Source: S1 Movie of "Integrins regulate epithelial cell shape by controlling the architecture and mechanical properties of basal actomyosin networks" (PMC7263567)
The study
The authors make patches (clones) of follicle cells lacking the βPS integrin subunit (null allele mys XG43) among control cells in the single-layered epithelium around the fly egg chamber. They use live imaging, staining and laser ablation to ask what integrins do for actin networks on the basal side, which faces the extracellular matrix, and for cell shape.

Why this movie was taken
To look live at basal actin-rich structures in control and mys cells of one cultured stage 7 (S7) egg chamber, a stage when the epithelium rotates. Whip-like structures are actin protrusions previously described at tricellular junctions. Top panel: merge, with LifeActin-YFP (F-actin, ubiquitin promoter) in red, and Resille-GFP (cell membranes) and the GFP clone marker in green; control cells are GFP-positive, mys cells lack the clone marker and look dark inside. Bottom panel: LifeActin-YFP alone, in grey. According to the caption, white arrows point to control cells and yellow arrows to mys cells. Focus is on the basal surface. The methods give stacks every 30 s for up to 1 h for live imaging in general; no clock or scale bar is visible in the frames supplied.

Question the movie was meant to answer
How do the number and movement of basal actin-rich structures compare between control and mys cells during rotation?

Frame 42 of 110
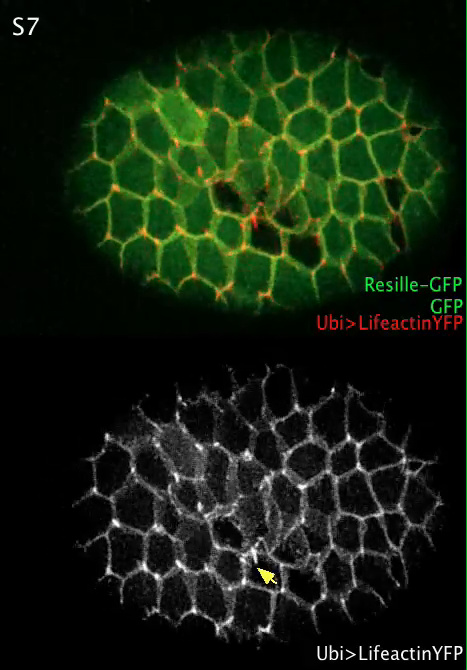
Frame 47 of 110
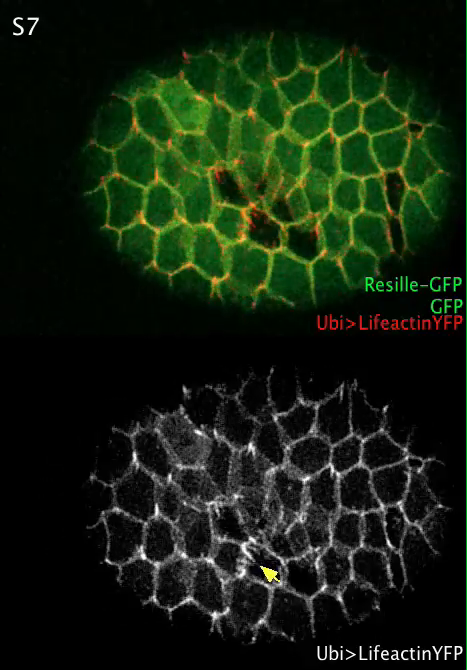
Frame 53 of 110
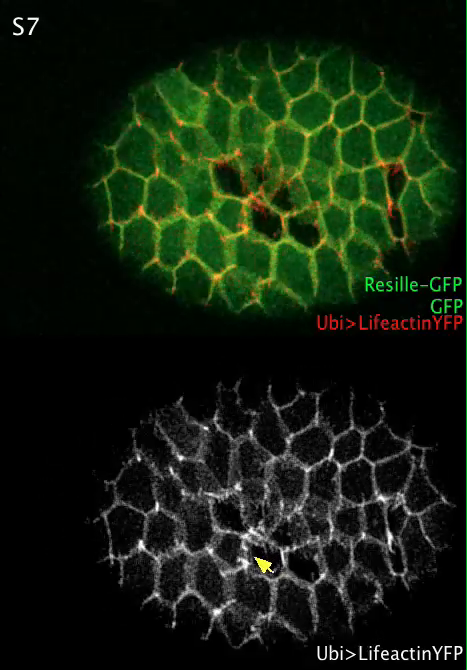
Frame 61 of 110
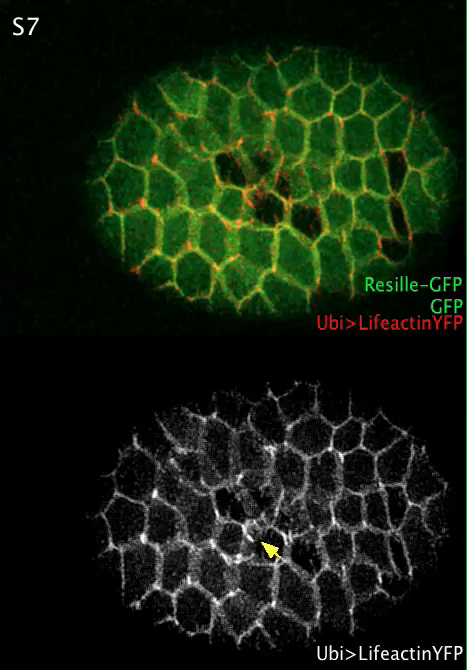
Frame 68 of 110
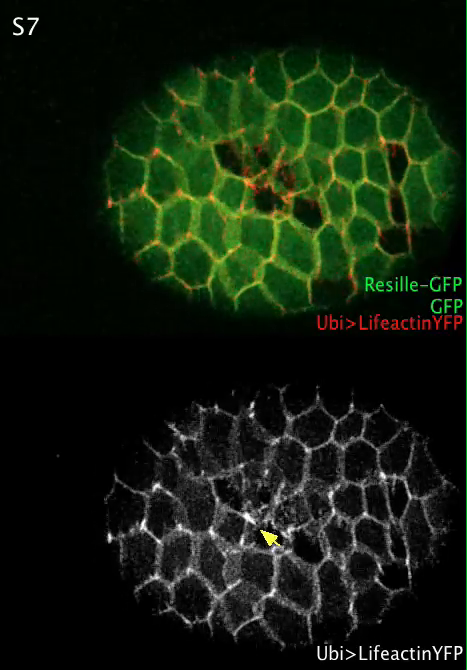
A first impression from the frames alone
Actin whips keep regrowing from one corner of a mys cell, and that site travels with the cell, not the matrix. Seen: rods form, knot, collapse and reform at the same corner (about frames 44-47, 56, 62, 75, 84-97, bar at 105) while the cell is carried forward by a large fraction of its own width or more. Known: whips are normally described at tricellular junctions, and integrin sites are normally tied to the matrix. Inference: loss of BetaPS may leave a persistent actin-nucleating hub (Ena, formin or WAVE type) attached to a cell corner, so the excess arises from a few repeatedly firing sites and not from uniformly raised assembly.

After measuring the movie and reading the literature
Actin whips recur at migrating mutant cells' fronts
In one rotating fly egg chamber, cells lacking an integrin keep making actin whips on their front side as they move, often at preferred stretches of the front, but control cells also show preferred places, so this does not show a special actin-making corner created by integrin loss.

What could not be tested comes first. The movie has no label for the matrix or for actin-assembly proteins, it is one egg chamber, and none of the three other movies opened shows actin during rotation. The cause of any favoured site is therefore untested.

The first reader saw whips regrowing from one corner of a mutant cell while it moved, and proposed that integrin loss leaves an actin-making hub there. The whips are real. They come and go at the upper border of the arrowed cell between frames 42 and 98, followed by a bright bar, while the cell moves about two of its diameters.

Away from the cell cortex, the actin signal is stronger at the front than the rear in 8 of 8 tracked mutant cells and 6 of 15 controls. A band that includes the cortex shows this in only 5 of 8 mutants, so the bias concerns structures reaching into the cell. Within the front, activity returns to similar places in 7 of 8 mutant cells, but also in 12 of 15 controls. Deeper in the cell the mutants lean higher, without reaching significance. Recurrence is therefore real but not shown to be special to the mutant.

The arrowed cell is the most consistent case across settings. Even there, the centre of activity drifts by about 35 degrees along a stretch that contains three cell vertices, so the corner is better described as a short piece of the front. A neighbour equally rich in whips recurs significantly in one of six settings. The episodes are slow fluctuations with no clear rhythm, and are not explained by focus shared with control cells.

The simplest account, which I put at about 70%, is that these cells keep an ordinary migratory front and carry more whips on it. The source paper counts about six whips per mutant front against two in controls, and its fixed image shows combs along mutant fronts. Its Fig 2 and Fig 5 concern later cells, with protrusions around the perimeter and their loss after Abi depletion. The nearest known result is that follicle cells keep one long-lived leading region, held by Fat2 and WAVE, for repeated protrusion.

What is left as new is small: recurring whip sites in integrin-null cells of one egg chamber. A hub caused by integrin loss remains possible, at about 15%. Imaging Abi or Ena with LifeActin in stage 7 clones, with matched controls, would decide it.

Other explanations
(1) Crowded vertices, about 50% as a contributor to the one-corner look. For: three vertices within about 50 degrees in cell 29; control recurrence in 12 of 15 fits static vertex signal. Against: rods at frames 73-80 stand between vertices, and cell 29 still recurs (0.35-0.41) in the deeper band.
(2) A sub-front actin-making hub in mys cells, caused by integrin loss, about 15%. For: recurrence in 7 of 8 mys cells, so the first reader's refuting result (random positions) was not met; cell 29 scores 0.35-0.45 at all six settings; the deeper-band trend. Against: control recurrence is as common at the default setting; cell 31, equally rich in whips, is significant in 1 of 6 settings; sites drift 32-63 degrees. The marker test cannot be run here.
(3) Freed actin raising assembly wherever protrusions are allowed, about 60% as an upstream cause, compatible with the best explanation. For: front signal is higher in mys (median 9.8 vs 1.9), stress fibres fall (Fig 1). Against: the S7 excess is front-biased.
(4) Focus or display artefact, about 5%. Against: no synchrony after detrending. For: raw rho 0.65 and falling signal over the movie.
(5) Rods owned by the mys cell in front: not excluded for single rods.

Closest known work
PMC9576270 (opened, keyword passages), the nearest: Fat2 keeps WAVE at one long-lived region of each leading edge for repeated cycles of protrusion as cells migrate. Same: a cell-borne front zone that fires repeatedly. Differs: control and fat2 cells, filopodia and lamellipodia, no mys clones. Left as new: recurrence of whips in mys cells, with one cell staying in a subsection of its front.
PMC7263567 (source, opened by passages): same whips, number and place, no recurrence.
PMC8610420 (opened by passages): front-forming adhesions stay fixed to the basement membrane; no integrin loss in the passages read.
PMC11829772, PMC5720821, PMC7961075 (opened by keyword, no match for whips). PMC5507772: title and opening only.

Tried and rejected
My first draft called the hub idea not supported and stressed cell 31. The full count (7 of 8 mys cells recur) speaks against that, so I changed it. The cortex-including band was dominated by junctions and gave front bias in 5 of 8. The recurrence score is significant in most controls, and depends on depth and threshold. GFP in control cytoplasm may leak into the grey panel, so mys and control levels are not strictly comparable. White-noise shuffling does not model slow noise. No minutes or micrometres: no clock or scale bar. Cells share one tissue, so they are not independent egg chambers.

